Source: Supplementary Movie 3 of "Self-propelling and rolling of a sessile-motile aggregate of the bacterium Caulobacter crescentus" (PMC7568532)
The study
Wild-type Caulobacter crescentus (CB15) forms rosettes, clusters of stalked, non-motile cells joined by their stalks near a common centre; dividing members can carry a flagellum. The authors film rosettes in growth medium between two coverslips about 50 µm apart and compare their movements with those of single swimming swarmer cells.

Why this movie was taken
It follows one rosette (radius 4.0 µm) close to the solid surface (gap 1.2 ± 0.7 µm); a companion movie follows one farther away. Imaging is unstained phase contrast, 100x objective. Position and rotation were reconstructed from the images, treating the rosette as a rigid body. Main panel: a meshed sphere is the 3D model, in a box with numbered axes (units not printed, presumably µm); dark blurred ovals on the walls and floor appear to be its projections. The sphere's cyan-to-magenta colours are not explained; they appear to mark its orientation. Inset, lower right: zoomed phase-contrast view with the model's yellow mesh overlaid. Stated view size 47 × 36 µm. A clock in seconds is printed, 0.00 to 35.32 s.

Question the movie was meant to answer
How, if at all, does a rosette near a surface change position and orientation over time, and how do the two relate?

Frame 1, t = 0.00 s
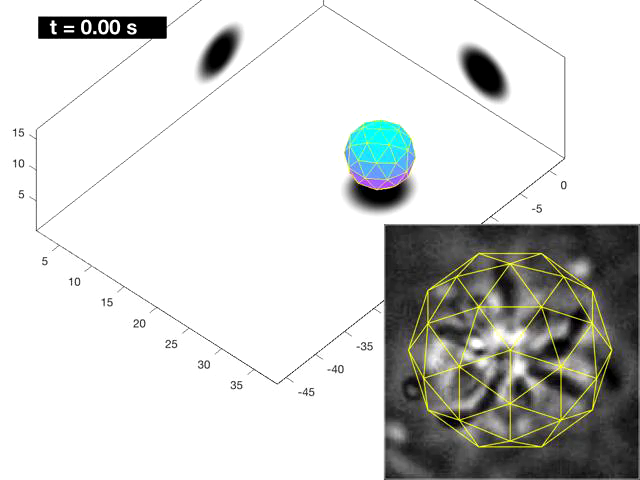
The rosette is a colony of *Caulobacter* cells held together at their stalk tips, in other work by the adhesive holdfast polysaccharide, with the cell bodies pointing outward. Here elongated bodies, dark or bright depending on their focal height, radiate from a bright centre where the stalks probably converge. Some bodies reach the edge of the 4 µm model sphere or slightly beyond it, so the real colony is rougher than a ball.

Stalked cells lack a flagellum, but a dividing member builds one at its free, outward pole, before it releases a swarmer. Rotary motors there could push and twist the whole cluster. Flagella are too thin to see here, so the number of active motors is unknown. Forces from several motors at scattered positions would partly cancel, leaving a net force and torque.

The experiment asks what such forces do about 1.2 µm from a wall. Drag is greater on the side facing the surface, so a spinning rosette could gain traction and roll, linking rotation to travel. Thermal motion is the alternative: it should move a body this size only a few micrometres in 35 s and turn it modestly.

This frame sets the starting position and orientation; it cannot yet show whether the rosette is moving.

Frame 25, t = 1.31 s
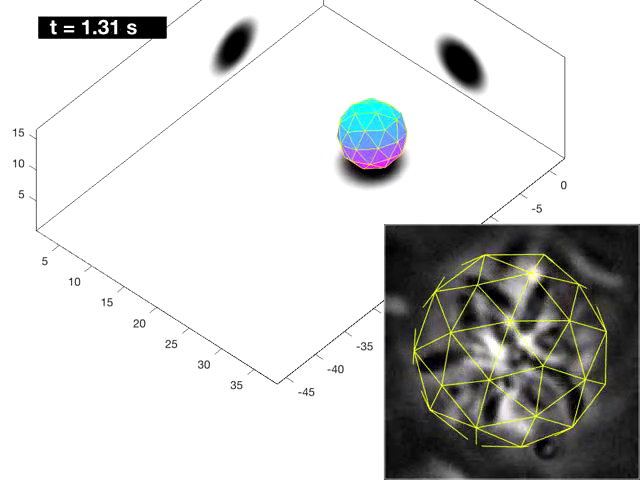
The rosette is being driven, most likely by flagellar motors on its dividing members. In 1.31 s it travels about 4 µm along the surface and dips by perhaps half a micrometre or more, while thermal motion should shift a body this size by only about half a micrometre and turn it by several degrees.

The radiating cell bodies turn together counterclockwise in the image by roughly 70–90°, without reversing, so the stalk junctions pass the torque to the whole colony. Such a spin would arise if a motor's thrust misses the centre or motor torques fail to cancel; which one acts cannot be seen. Background flow might carry the rosette, but would hardly spin it this way.

Most of this rotation is about an axis nearly perpendicular to the surface, which gives little rolling traction. The smaller tilt, a little over 20°, goes mainly forward along the path, the sense rolling would give, but slip-free rolling over 4 µm would need nearly 60°. Direct thrust, or rolling with much slip, probably supplies the rest of the travel.

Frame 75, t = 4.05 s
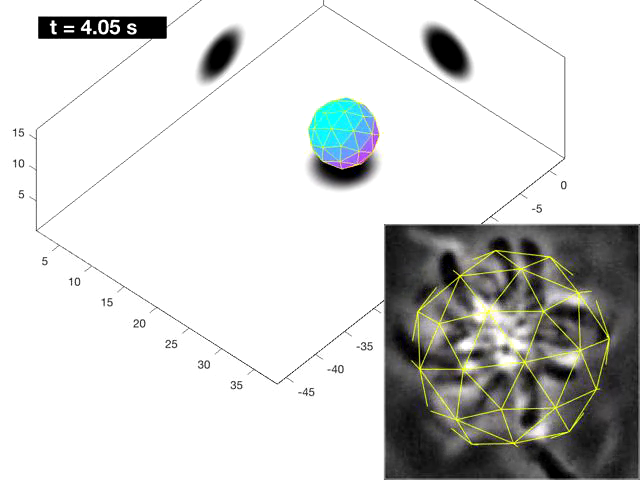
The rosette's drive briefly flips before it recovers. Near 1.6 s the advance ends, and over the next half second the colony backs up by about half a micrometre while its radiating bodies turn clockwise by some 12–20°, several times the turn that thermal motion should give. Force and torque change sign together, as they would if a dominant flagellar motor switched direction; in free CB15 swarmers such switching alternates forward and backward swimming (PMC4302598). A changed balance among several unseen motors remains possible.

After another pause near 2.8 s, the rosette covers some 2.5 µm along the surface while its bodies swing roughly 55–70° counterclockwise, the original sense. Travel and spin thus recover together, again suggesting that shared motors supply both.

During the flip and pause the colony climbs by about 1 µm, then loses most of it, ending perhaps 0.4 µm higher. The model's upper pole comes to lean toward travel: over the interval it tips forward by about 35°, a little over half of what slip-free rolling would need, so partial rolling accompanies the drive.

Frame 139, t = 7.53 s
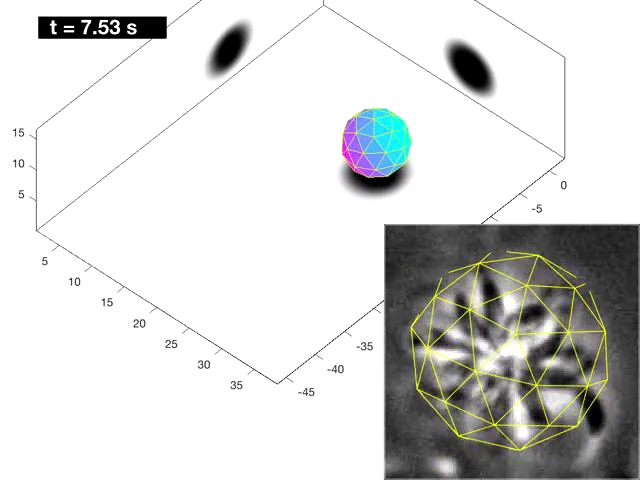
The rosette goes through another drive cycle, two bursts separated by a brief flip. Between 4.05 and about 5.8 s it travels roughly 3 µm, and its path bends by about 115° in the same counterclockwise sense as its spin, while the cell bodies turn by perhaps 75–105°. A path that bends with the body is what thrust from flagellated members fixed in the colony would produce, because the spin swings the thrust direction round. A rolling axis carried round by the spin could also bend the path.

From about 5.9 to 7.0 s the rosette backs up by roughly 0.7 µm and its bodies turn clockwise by some 15–20°, more than thermal motion should give. It then covers nearly 2 µm in half a second as the spin resumes counterclockwise. Travel and spin have now reversed and recovered together again, which strengthens the case for a motor that switches direction; a shifting balance of thrusts remains possible.

The colony also tips forward along its path by about 65°, some three quarters of what slip-free rolling over this distance needs, so rolling with slip accompanies the spin. It sinks by perhaps 0.3 µm, probably gaining some wall drag.

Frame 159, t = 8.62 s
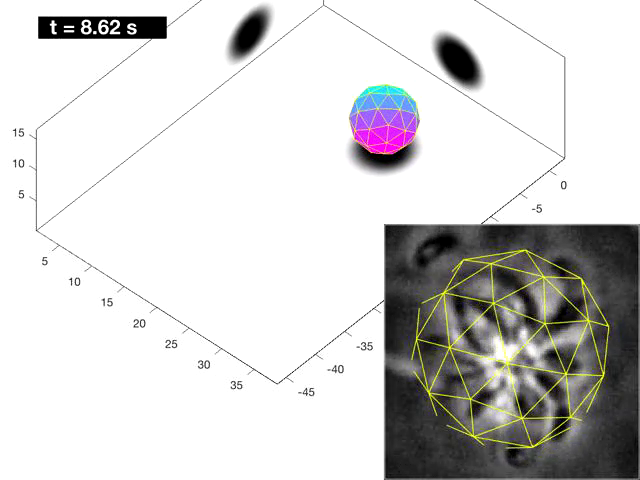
The rosette stays in its driven state: it travels about 4 µm in 1.1 s without a lull, and its height barely changes. The bodies at its rim swing about 90° counterclockwise, carried by the shared stalk centre, and the path again bends in that sense, by roughly 60–70°. This repeats the pattern expected if thrust-producing members are fixed in the colony and turn with it.

Travel and spin now partly separate. Speed falls from about 5 to 3 µm/s, while the spin stays near 70–90° per second. The motors' net force and net torque can therefore vary somewhat independently, so a single motor is probably too simple; several motors with changing balance are plausible.

The colony tips by only about 25–30°, half of it sideways to its path, against nearly 60° for slip-free rolling, so spin dominates and direct thrust probably supplies most of the travel here. A neighbouring cell does not turn with the rosette, arguing against a swirling flow, although it roughly keeps pace, so some shared drift remains possible.

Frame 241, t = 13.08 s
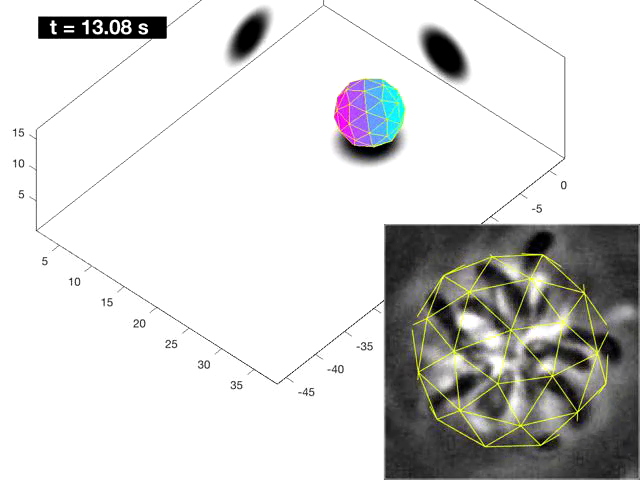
The rosette is now circling: its motors drive it around a full counterclockwise loop about 4 µm across. It travels roughly 14 µm yet ends only about 2 µm from where it began. Over the same 4.5 s the colony spins counterclockwise by roughly 240–330°, and its direction of travel turns by about 380°, somewhat more. Thrust fixed in a spinning body predicts a loop of this kind, and about 3 µm/s with the heading turning near 85° per second gives a radius of about 2 µm, as seen. A steady background drift would not bring the rosette back, so the shared drift I left open can be only a minor contributor.

The colony also tips forward all the way round, at roughly 20–40° per second for most of the loop and along its changing direction of travel, adding up to some 110°. Slip-free rolling would need about 200°, so the rosette seems to roll with considerable slip while it spins. A tipping axis that follows the heading fits traction at the wall, although thrust fixed off-centre in the body would also carry its torque round with it.

Spin slows near 11 s while travel continues at over 2 µm/s, again suggesting that several motors set force and torque separately. Height stays within about 0.4 µm.

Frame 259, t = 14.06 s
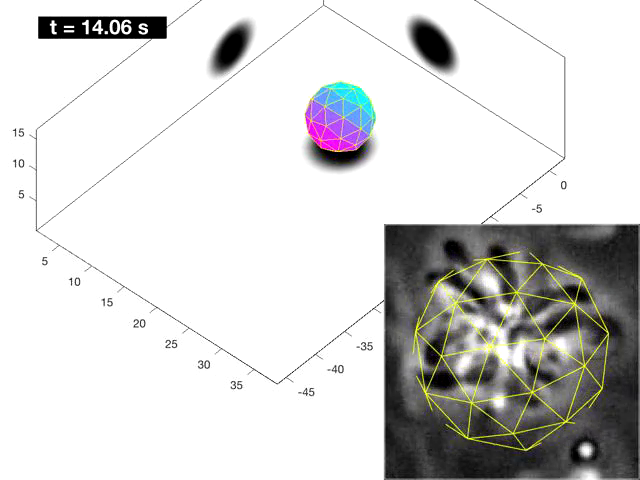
The rosette's motors keep driving it around the counterclockwise curve, spinning and tipping forward at once as in the loop before. It travels about 3.5 µm in 1 s without a lull, with height varying by only about 0.5 µm, and its path bends by perhaps 60–70°. The cell bodies turn counterclockwise by roughly 45–60°, so heading and body orientation still change together, as thrust fixed in the colony predicts.

The colony also tips by nearly 30°, almost entirely along its direction of travel. The stalk centre shifts off the model's middle, and bodies on one side come to project beyond the sphere while the opposite side loses sharp bodies. Slip-free rolling over this distance would need about 50°, so the rosette turns over at a little more than half that rate, about the same share as during the loop. Such a steady share suggests that travel and tipping are coupled, most simply by slipping traction at the wall. An off-centre flagellar thrust could produce the same tilt, so direct propulsion and partial rolling may act together.

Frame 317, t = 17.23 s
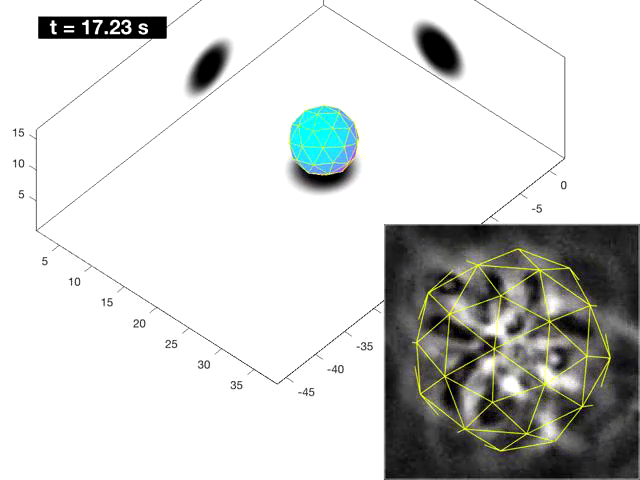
The rosette's spin about the surface normal fades, while the forward tipping that accompanied its circling carries on. Until about 15 s it still moves fast, near 3 µm/s, with counterclockwise spin. It then slows to about 1 µm/s or less; for some 0.2–0.3 s it shifts back slightly and its bodies turn clockwise by roughly 9°, and afterwards the spin stays weak and the path is straighter, as expected if less spin swings the thrust direction. Rim bodies keep nearly the same bearing between some moments while others swap in and out of focus, so the colony turns mainly out of plane.

Over some 4 µm the colony tips forward by about 80°, more than the 60–65° of slip-free rolling. Most of this comes after the rosette slows, when it turns over about twice as far as that travel requires. The wall does not set that turning rate, so flagellar torque probably drives the turning and the colony slips, like a wheel turning faster than it advances. Tipping redirects body-fixed thrust, perhaps partly into or away from the wall, which could explain the slowdown; weaker or opposing motors could too.

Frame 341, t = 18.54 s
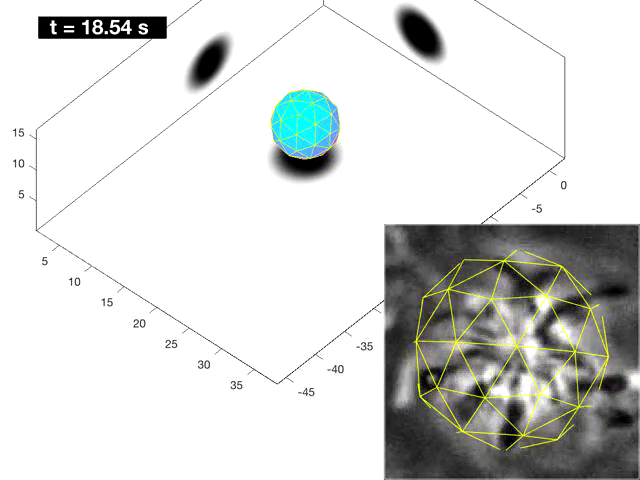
The rosette leaves its slow phase and re-enters the driven state, with travel, counterclockwise spin and forward tipping rising together. Until about 18.0 s it shifts only about 1 µm while rim bodies swing slowly, by perhaps 15–20°. In the last half second it covers nearly 2 µm, reaching almost 5 µm/s, and the bodies swing another 20° or so. The fading of spin in my last note was therefore temporary.

The colony also rises by perhaps 0.6–0.8 µm, mostly during this burst, a large change beside its mean gap of 1.2 µm. A wider gap should weaken wall traction, yet the rosette speeds up and tips forward at close to the slip-free rate. Direct flagellar thrust probably supplies the speed. The matching turn could come from off-centre thrust, or from members and flagella long enough to keep touching the surface; this interval cannot separate these.

Probably the earlier tipping turned some body-fixed thrust away from the wall; motors regaining output or ceasing to cancel could explain the restart.

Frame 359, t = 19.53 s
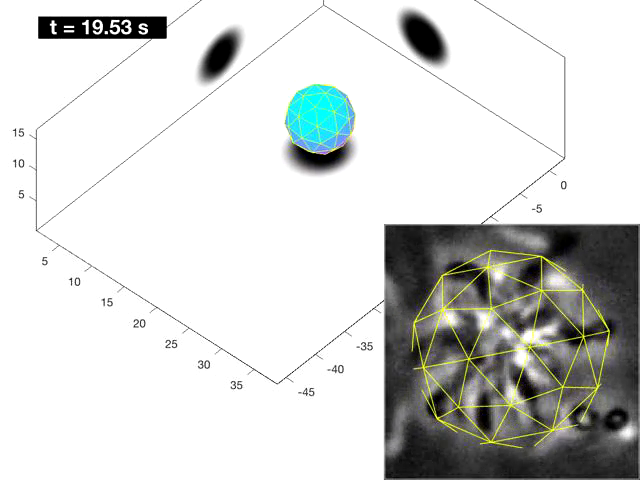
The rosette stays driven, but path and spin come apart. It travels about 1 µm in the first 0.3 s, briefly slows, then covers nearly 2 µm in the last half second, well above thermal motion. Between these legs its heading turns by roughly 100° clockwise, seen from above, whereas its cell bodies keep turning counterclockwise, by only about 15° in all. Thrust simply carried round by spin would bend the path the other way, so that picture, which fitted the earlier loop, is incomplete here.

The bright stalk region also shifts across the model and other bodies come into focus, so the colony tilts as well. In both legs the tilt is partly forward, and over the interval it amounts to about half of what slip-free rolling would need. Partial rolling may therefore contribute to both legs, but it does not explain the sharp turn between them. Tilting could redirect body-fixed thrust; alternatively, one motor may have weakened or switched direction, changing the net force. Unseen flagella leave both open. The colony first rises slightly, then ends about 0.3 µm lower than it began, probably regaining some wall drag.

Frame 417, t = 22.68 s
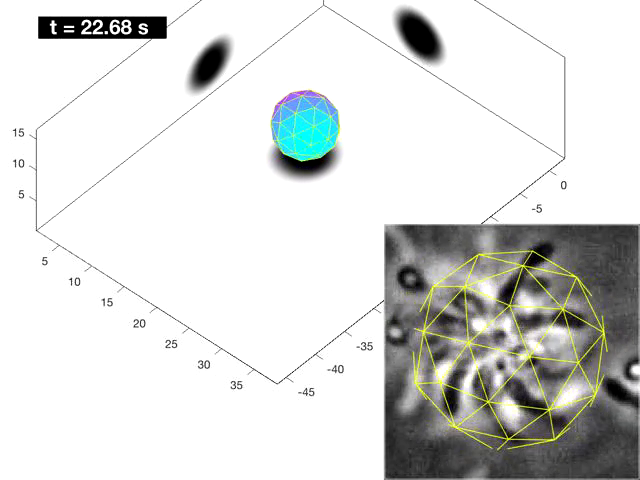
The rosette nearly stalls, its drive flips briefly, and then it returns. Until about 20.2 s the colony stays almost in place. Near 20.4 s it lurches some 0.7 µm while its bodies turn clockwise by about 10°, then drifts back slightly as they turn counterclockwise. Near 21.4 s it lurches about 0.75 µm again on a broadly similar heading, with a smaller clockwise turn of 5–10°. From 21.9 s it runs back in nearly the opposite direction, covering about 3 µm in 0.8 s at roughly 4 µm/s, while the bodies swing 30–40° counterclockwise.

Direction of travel and sense of spin therefore flip together, clockwise outward and counterclockwise on return. A flagellar motor that switches direction would reverse its thrust and its torque at once, so switching, as in free swarmers, is the simplest explanation; a changing balance among several motors could imitate it, and the second lurch is small.

The model's pole also tips by nearly 50° over the interval, about half of it during the final run and in the sense forward rolling would give. Height ends nearly unchanged, so this restart, unlike that near 18 s, needs no lift from the wall.

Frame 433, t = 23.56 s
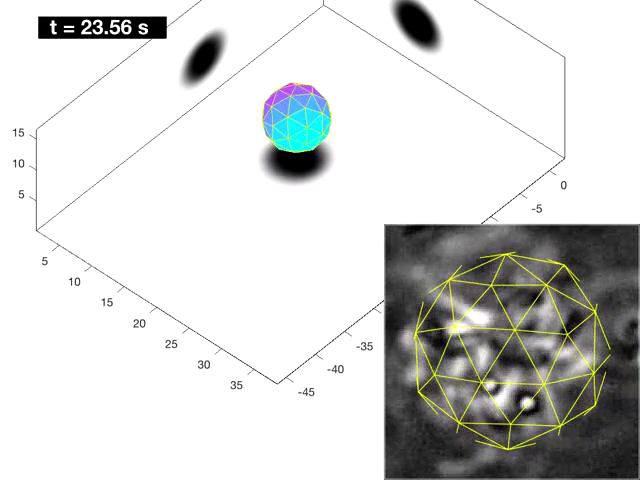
The rosette's drive turns away from the wall: the colony climbs about 1.6–1.7 µm in 0.9 s, its largest rise so far, while its spin fades until it almost stops. Thermal motion should give only about 0.3 µm of vertical movement, so net thrust probably now has an outward component. The rise begins alongside a tilt of roughly 20°, which could have swung body-fixed thrust off the surface; a changed balance among unseen flagella could also do this.

Along the surface, the rosette covers about 1.5 µm, mostly in the first 0.7 s, then nearly halts while still rising. One end-on cell body and a dark body at the rim keep almost the same bearing through the later part. Force thus persists while torque nearly cancels, and such limited tilting leaves little role for rolling. The central stalk region loses focus, but surrounding cells blur too, so the height change rests mainly on the reconstruction.

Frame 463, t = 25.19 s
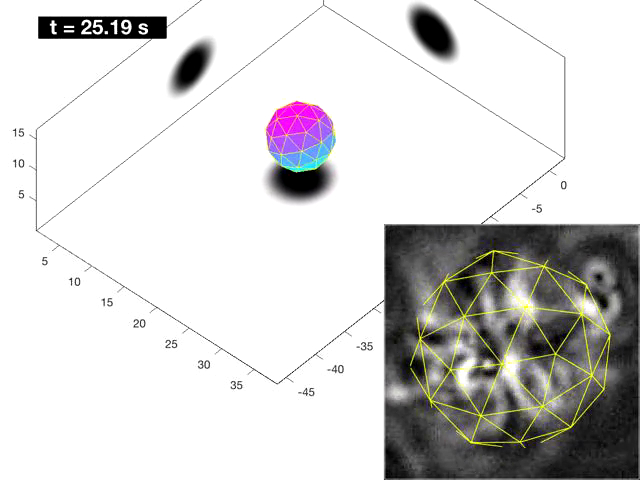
The rosette's drive first flips, then swings back along the surface with strong forward tipping. Until about 24.2 s it keeps climbing by nearly 1 µm, shifts about 1.2 µm back from its earlier heading, and its cell bodies turn clockwise by roughly 25–35°, well beyond thermal motion. Reversed travel with reversed spin is what a flagellar motor switching direction would give. It then turns sharply, by more than 110° clockwise seen from above, travels some 3.5 µm at over 3 µm/s, and sinks by nearly 1 µm, while a weak counterclockwise spin returns. A neighbouring cell stays almost in place as the colony passes, so this is propulsion, not drift.

During this run the colony tips by roughly 50–60° in the direction of travel, while bodies swap in and out of focus. That nearly matches slip-free rolling, but the colony starts this run unusually far from the wall, where traction should be weak. Flagellar torque and thrust together could give the same match. The tipping may also have turned outward thrust back toward the surface.

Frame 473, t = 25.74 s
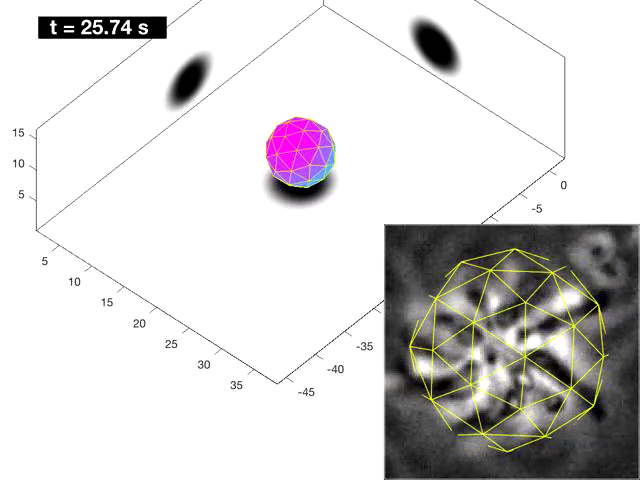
The rosette's drive now points back at the wall: the colony drops by about 2 µm in 0.55 s while moving only about half a micrometre along the surface. Thermal motion should account for only a few tenths of a micrometre vertically, and such a loose, water-filled cluster probably sediments more slowly than this. Flagellar thrust therefore likely supplies most of the descent, supporting my suggestion that tipping had turned it inward. Rosette bodies sharpen while the neighbouring cell stays blurred, which fits real descent better than focal drift.

The colony also tilts by roughly 30°, carrying its end-on members across its face, but spins only about 5–10° counterclockwise. Slip-free rolling over so short a path would need less than 10°, so off-centre thrust or motor torque probably drives the tilt. Both descent and tilt slow in the last 0.1 s, perhaps as wall drag rises or the motors' balance changes.

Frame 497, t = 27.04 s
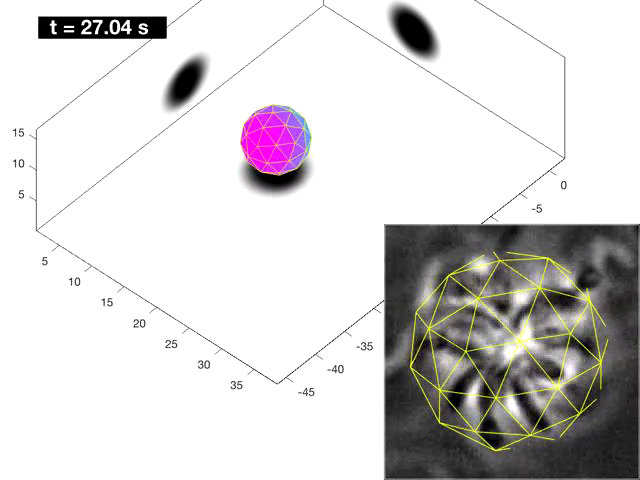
The rosette's descent ends and its drive returns to the plane of the wall, with counterclockwise spin resuming alongside. The colony holds its height to within about 0.3 µm. Rising wall drag could slow an inward push but should not remove it, so the tilt or a changed motor balance has probably turned thrust parallel to the surface.

Until about 26.4 s the colony creeps, covering just under 1 µm. It then covers roughly 2.5 µm in 0.65 s and is fastest at the end, well beyond thermal motion. Rim bodies turn counterclockwise throughout, by perhaps 50° in all, and the heading bends by a similar amount in the same sense. Thrust fixed in the colony again explains this, as it did during the earlier loop.

The stalk junction comes into sharp focus near the model's centre, with curved bodies fanning out from it, so some tilting accompanies the spin. Partial rolling remains possible, but spin about the surface normal again dominates.

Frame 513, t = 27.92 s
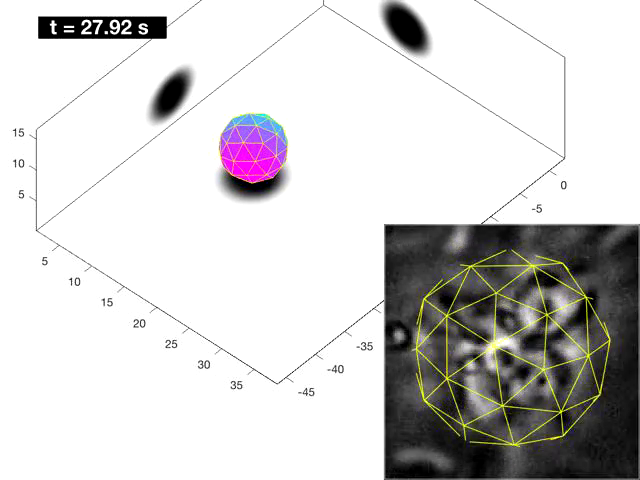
The rosette stays in its driven state, circling as in the earlier loop, but now with steady forward tipping added to its spin. It travels about 3 µm in 0.9 s and slows from roughly 5 to 3 µm/s, while its height falls by no more than about 0.3 µm. Its cell bodies swing counterclockwise by roughly 50°, and the heading bends by some 70–80° in the same sense. Thrust carried round by the members fixed in the colony explains most of this bend, but tilt or a changing motor balance probably adds to it.

The model also tips by about 40° at a fairly even rate, and its pole moves as forward rolling along the curving path would move it. The fan of curved bodies gives way to compact, end-on ones, fitting members that swing toward the viewer. Slip-free rolling over this path would need about 45°, so the colony may be rolling with little slip, close to the wall. Off-centre flagellar torque could explain the tilt equally well if it happened to match the speed.

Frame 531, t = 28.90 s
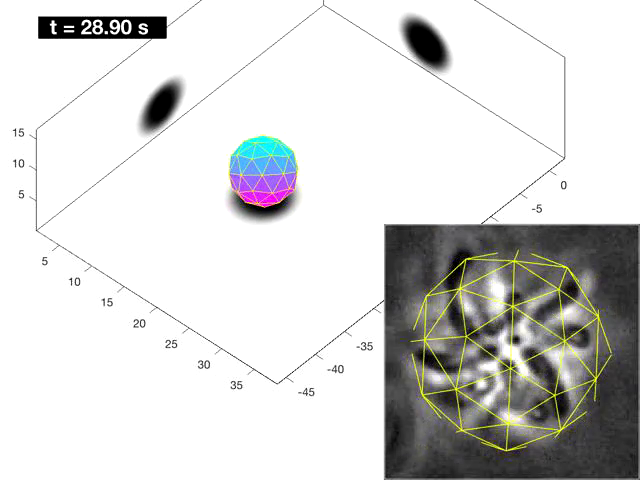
The rosette keeps travelling, and forward tipping now outweighs spin. It covers about 3.5 µm in 1 s without a clear lull and sinks by perhaps 0.4–0.5 µm. The model's upper side swings roughly 45–50° toward the direction of travel at a fairly even rate, with almost no sideways tilt. Slip-free rolling over this path would need about 50°, so rolling with very little slip fits, as it did in the preceding interval. The descent should also strengthen wall traction, which may be why turning and travel match so closely. An off-centre flagellar thrust or motor torque could still produce the same tilt.

Cell bodies turn counterclockwise by perhaps 30–45°, yet the heading bends by about 60° in that sense. Spin-carried thrust therefore explains only part of the turn; tilt or a changed motor balance may redirect the force as well. Compact, end-on bodies give way to long ones radiating from a sharp stalk junction, showing how out-of-plane turning brings different members into the focal plane.

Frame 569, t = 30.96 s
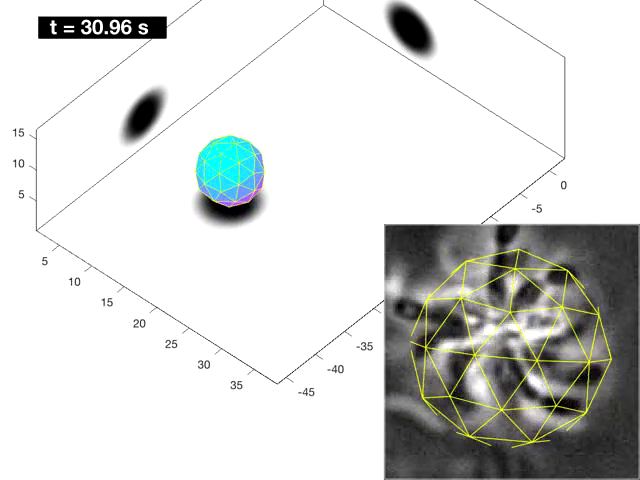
The rosette slows, swings its heading through a half turn, and runs off nearly the opposite way. It first advances about 0.8 µm, then moves only about half a micrometre until about 29.8 s. Its counterclockwise spin and forward tipping continue through this slow phase, the colony turning over further than its travel requires, so torque persists while net thrust is nearly cancelled. The heading swings counterclockwise by about 170°, but the bodies turn only some 40–60° meanwhile, so spin alone does not explain the reversal; a changed balance among the unseen flagella probably contributes.

The colony then covers about 5 µm in 1.1 s, peaking above 6 µm/s and rising by perhaps 0.8 µm. From 30.3 s, a body projecting beyond the rim swings about 40° counterclockwise, and the heading bends the same way by perhaps 60–80°, so body-carried thrust explains part of this turn.

During the fastest part, from about 30.2 s, the model tilts mostly sideways to its path rather than toward it. Slip-free rolling would have needed nearly 60° of forward tipping, so direct thrust probably carries the colony here, with the wall slipping beneath it.

